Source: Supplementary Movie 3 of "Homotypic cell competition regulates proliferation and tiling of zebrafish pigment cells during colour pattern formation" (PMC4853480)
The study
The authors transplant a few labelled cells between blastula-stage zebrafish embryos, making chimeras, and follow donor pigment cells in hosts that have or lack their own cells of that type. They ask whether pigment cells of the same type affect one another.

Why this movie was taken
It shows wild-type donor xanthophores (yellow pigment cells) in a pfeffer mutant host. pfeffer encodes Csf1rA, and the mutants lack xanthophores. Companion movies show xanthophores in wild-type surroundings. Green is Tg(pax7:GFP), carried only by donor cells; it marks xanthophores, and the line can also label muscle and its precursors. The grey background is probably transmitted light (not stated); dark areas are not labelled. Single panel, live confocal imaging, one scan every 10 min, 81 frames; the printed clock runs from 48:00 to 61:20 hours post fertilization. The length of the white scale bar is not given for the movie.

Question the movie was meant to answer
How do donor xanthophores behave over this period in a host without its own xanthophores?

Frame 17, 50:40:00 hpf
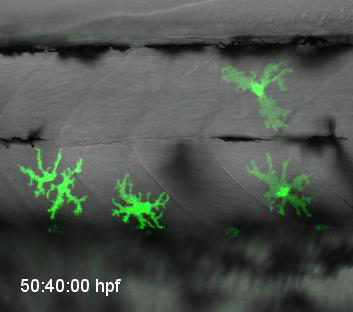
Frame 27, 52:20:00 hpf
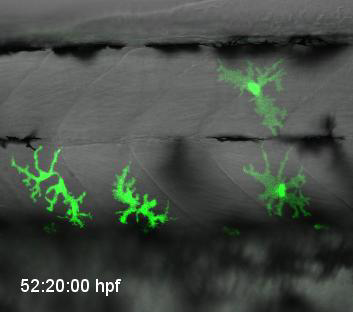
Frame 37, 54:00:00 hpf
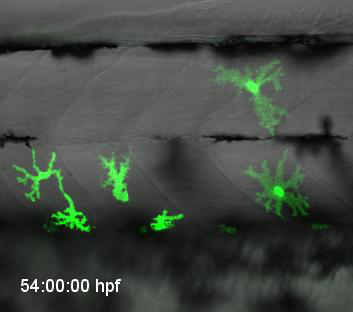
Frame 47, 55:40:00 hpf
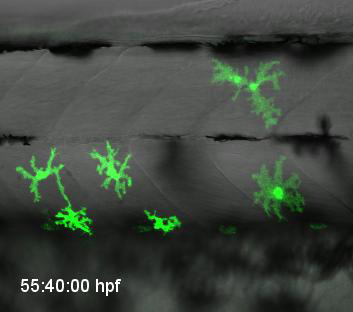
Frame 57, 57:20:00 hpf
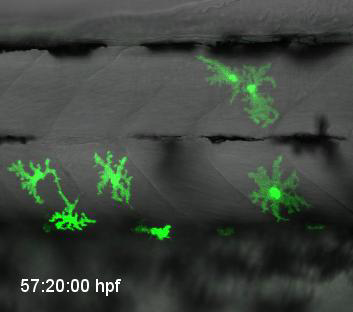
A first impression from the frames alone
A strand between sisters lasts over ten hours and changes its root. Seen: a thin process joins the sisters from about 50:40. A second, thinner process from the dorsal sister joins it at about 58:50-60:10, making a Y. The original root then withdraws by 60:30 into a curled stump, and the link continues through the newer process until it is a beaded thread at 61:20. Inference: the link behaves like an adhesive contact that can be handed from one arm to another, not like a single fixed midbody bridge. It could also carry signals, as long xanthophore projections (airinemes) do at later stages, although those are different structures. Its lifetime does not fit simple contact repulsion between cells of the same type.

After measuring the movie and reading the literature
Sister pigment cells swap arms while staying linked
After one yellow pigment cell divided, its two daughters moved apart yet stayed linked for about nine hours by a thin strand that appears to form as a new contact after division, and the link then passed weakly from one arm to another.

What cannot be settled comes first: these are maximum-intensity projections of GFP, so touch, adhesion, cytoplasmic continuity and signalling are untested. The evidence is one sister pair and one hand-over.

When a wild-type xanthophore divides in a pfeffer host, its daughters move apart. The first reader saw that the oldest pair stays tied by a strand that later changes its root. The pictures support this, with limits.

The mother cleaves at frames 9-12. Just after, the route of the later strand is dark in 5 of 6 frames from 12 to 17, with a brief touch at 16, while the sisters touch lower down. A thread closes there at frames 18-19, about 51:00. It is therefore most likely a new contact, not a leftover of cytokinesis, although a bridge too thin to see is possible. The lower contact is lost later, so the site of contact had already moved once.

From frame 19 to 75 the link is well above background in 51 of 57 frames while the somata separate from about 28 to 65 pixels. One frame (53) is no better than separated cells, and frames 69-73 are weak. The same measure gives about zero for unrelated neighbours and for the middle sisters after parting. A second root appears around frames 67-72, the pair forms a Y, and the original root, already weak from 69, is gone at 76. The remaining thread is barely above separated pairs and may be broken at frame 81. A firm duration is about nine hours, not more than ten.

This is neither general among sisters nor confined to them: the middle sisters parted within about 20 min, and in wild-type Movie 1 two undivided cells meet at frame 45 and remain joined for six hours. Movie 2 could not test it.

The best account is an ordinary arm-to-arm contact, stretched and renewed. The paper marks contacts between these very cells in Fig. 3i-j and describes dynamic filopodial contact. It also proposes co-attraction with contact inhibition, so lasting contact is anticipated by its model. It does not report duration, origin or hand-over. Inherited midbody bridges are known in zebrafish gastrulae; airinemes are fast and vesicle-bearing, unlike these arms.

What is left as new is small: a contact made after division, kept for hours and moved between arms, in one pair. Two-colour sisters and full stacks would show whether the cells truly touch.

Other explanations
(1) Persistent midbody or cytoplasmic bridge: about 5%. For: sisters, long life, such bridges exist in zebrafish gastrulae. Against: strand route dark after cleavage, root changes. A sub-resolution bridge is not excluded. 
(2) Overlapping processes at different depths that never touch: about 12%. For: maximum-intensity projections, branching cells, dim points at the kink. Against: end-to-end meeting at one kink for hours while cells move. Not excluded, especially for frames 69-81. 
(3) New cytoplasmic continuity (nanotube-like): about 3%, untested. 
(4) Airineme: very unlikely; airinemes are fast, meandering and vesicle-bearing. 
(5) Codec or noise artefact: rejected for frames 19-68, except that frame 53 alone would not pass. 
(6) Sister-specific tether: disfavoured; middle sisters parted and non-sisters tether in Movie 1.

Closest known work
Nearest: PMC4853480 (opened), same cells and contact; reports filopodial extension and retraction making contacts. Left as new: duration, formation after cleavage, change of root, in one pair. 
PMC3102083 (opened, passages): gastrula sisters keep membrane bridges for hours; those are persistent midbodies with protein transfer. 
PMC4764569 (opened, passages): airinemes of the xanthophore lineage; different speed, form and target; it cites bridges between neural crest cells (McKinney 2011), which I searched for and did not find. 
PMC5155543 (opened, passages): xanthophores retract protrusions from melanophores; no sister strand. 
PMC3877381 (abstract only): contact inhibition in Xenopus neural crest through cadherin-11.

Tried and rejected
First Movie 1 measure was faulty because the soma fell outside the search box; redone in a corridor. There a dim muscle fibre gives 10-13 before contact, and one of three control corridors reached 20.8 (the nearer two stay at or below 3.5), so the pictures in a check are needed too. Strand position at the hand-over gave no clear recoil, so tension is not claimed. The dorsal-right pair (20-46) is not counted because the peak finder often missed a soma. Movie 2 could not test hand-over. Only one of the four pfeffer movies counted in the paper is available.

